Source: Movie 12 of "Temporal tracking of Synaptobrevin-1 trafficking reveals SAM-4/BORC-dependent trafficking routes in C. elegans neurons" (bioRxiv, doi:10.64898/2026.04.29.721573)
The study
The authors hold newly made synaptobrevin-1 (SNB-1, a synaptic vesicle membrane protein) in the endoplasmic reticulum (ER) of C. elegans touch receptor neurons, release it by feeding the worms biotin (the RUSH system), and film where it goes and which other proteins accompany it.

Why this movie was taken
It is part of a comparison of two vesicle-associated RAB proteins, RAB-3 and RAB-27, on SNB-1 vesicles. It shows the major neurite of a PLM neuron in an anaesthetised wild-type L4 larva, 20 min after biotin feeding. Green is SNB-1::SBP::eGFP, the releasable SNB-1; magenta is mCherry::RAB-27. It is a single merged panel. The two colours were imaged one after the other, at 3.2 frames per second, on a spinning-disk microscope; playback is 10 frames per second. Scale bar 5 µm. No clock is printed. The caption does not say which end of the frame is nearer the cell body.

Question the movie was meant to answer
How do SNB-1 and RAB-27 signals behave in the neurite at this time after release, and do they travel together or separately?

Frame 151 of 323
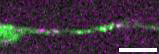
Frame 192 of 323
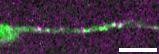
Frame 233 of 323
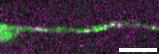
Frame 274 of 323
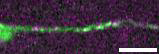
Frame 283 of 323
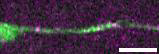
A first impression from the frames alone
SNB-1 gathers beside a RAB-27 membrane, detaches and runs outward, leaving RAB-27 behind. Frames and tracking notes: SNB-1 collects on the outer side of the far member, waits as a separate patch about 0.8 µm beyond it, then runs about 3 µm outward at about 1.4 µm/s without clear RAB-27, while the far member becomes RAB-27-rich again. Speed and direction fit known kinesin-3 transport if the swelling is the cell body. Inference: the RAB-27 membrane works as a stopover from which SNB-1 carriers restart, not as the carrier itself. A chance stop beside an unrelated organelle would look the same.

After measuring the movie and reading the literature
Synaptic cargo pauses near RAB-27 spot, then runs
In one nerve fibre, one packet of newly made synaptic vesicle protein crept past a stationary RAB-27-rich spot, paused about one micrometre beyond it, then ran outward without RAB-27 that this file can reveal; stop-and-go transport explains it, and whether the spot caused the stop is not shown.

First, the limits. The stopover idea needs SNB-1 to stop at RAB-27 sites more than at equally SNB-1-rich sites. That test is inconclusive: 10 of 16 automatic run endpoints, 6.5 expected (p about 0.037), falling to 6 of 11, 4.5 expected (p=0.25), once repeat visits to a site are merged. Simultaneous imaging, mutants and a second neurite at this time point are not available.

What is seen is one event in one neurite. An SNB-1 excess sits on the far member of the pair at frames 188-192, creeps outward at about 0.13 µm/s, stands about 1.2 µm beyond it at frames 216-225, then runs out of frame at 1.4 µm/s over 3.5-3.8 µm. The score is over twice the best that the same search finds at other times. One further departure from the same spot is likely, one marginal.

The runner shows no RAB-27 above crosstalk. A faint magenta line follows it, but its magenta-to-green ratio, 0.36, lies inside the 0.20-0.54 found on 19 of 19 runs in a movie with no red fluorophore. Dim RAB-27 is not excluded. The far member's raw magenta stays flat while SNB-1 rises and falls, which explains why it looks 'RAB-27-rich again'; corrected for crosstalk it dips and recovers, so a real change cannot be ruled out.

The best reading is stop-and-go transport through a crowded stretch. SNB-1 carriers also pause and resume in two of two movies without RAB label, and nine long runs cross RAB-27 sites at about their own speed, with a tracker that favours steady runs. Against this, endpoints do lie nearer RAB-27 than chance: 12 of 17, 7.4 expected, p=0.02; 8 of 12 merged visits, 5.1 expected, p=0.08. The other RAB-27 movie gives 1 of 6, 1.3 expected. The cause of the pause, the motor and the outward direction are inferred.

The paper makes SNB-1 running without RAB-27 the majority case (about 8% co-migrate; Fig 3; Fig S4). Its kymographs show pauses between runs, but I found no analysis of pausing at RAB-27 sites. The nearest paper opened, PMC7873188, reports synaptic vesicle precursors pausing and restarting at fixed axonal positions in another C. elegans neuron. What is left as new is the position of one pause beside a RAB-27 spot, which is little.

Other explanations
(a) RAB-27 membrane is a functional stopover: about 0.13. For: checks as above. Against: restart 1.2 µm away; not significant once repeat visits are merged; 0 sign of it in Movie 11 (1 of 6 endpoints, 1.3 expected); 10 of 10 long outward runs examined spend 1-4 frames per 7 px at the RAB-27 sites they cross (9 of the 10 cross any), about their own speed (1.6-3.6), though the tracker favours steady runs.
(b) SNB-1 sorts or buds off the RAB-27 membrane: about 0.06. For: far-member green falls 115 to 85 as the patch separates, and corrected magenta recovers 41 to 53. Against: green was 91 before the rise, so it rose and fell back, as for a passer-by.
(c) The runner carries RAB-27: about 0.05. For: a magenta line is present. Against: M/G 0.36 is inside the range of the movie with no red fluorophore. Offset does not settle it.
(d) Drift, focus or splice artefact: about 0.01. No repeated frames, under 1 px drift during the run, score over twice the null maximum.

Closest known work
Nearest opened: PMC7873188 (keyword passages): synaptic vesicle precursors in C. elegans DA9 pause at fixed positions, interpreted as microtubule ends, then resume, while others pass the same position. Same: pause and restart at fixed sites. Differs: neuron, GFP::RAB-3 label, no second organelle marked. Left as new: only the adjacency of one pausing SNB-1 carrier to a RAB-27 spot.
PMC4199485 (opened): pause frequency and run length of GFP::RAB-3 in PLM, set by SAM-4/UNC-104. Same neuron; no RAB-27.
PMC11081264 (opened): heterogeneous SV-protein carriers in proximal PLM; no relevant RAB-27 passage found.
PMC7360120 (opened): stationary ELKS1 captures mobile Rab6 cargo; there the Rab is on the mobile partner.
Vasudevan et al. 2023 J Cell Sci, 'Transport of synaptic vesicles is modulated by vesicular reversals and stationary cargo clusters': not opened, seen only as a reference in PMC11081264; by its title possibly the closest.

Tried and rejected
Weak magenta on the runner as RAB-27: not above the mCherry-free control. Movie 7's red background is clipped at zero and display scaling differs between movies, so 0.37 is approximate. Movie 10 as positive control for label on movers: pooled M/G 0.27, no higher than crosstalk, so uninformative. Usable positives: main f264-274 (0.85) and 5 of 25 Movie 14 runs above 1.0. First endpoint test (18 endpoints, partly chosen by eye; p=0.026 RAB-27, p=0.001 SNB-1) superseded by automatic and merged tests. Same tests elsewhere, automatic endpoints near label: RAB-3 17 of 33 (12.6 expected, p=0.08), CTNS-1 3 of 9 (1.6 expected), no red 6 of 14 (7.1 expected). The Movie 11 matched p value rests on 2 visits and is meaningless. My first statement that far-member RAB-27 is flat holds for raw magenta only.

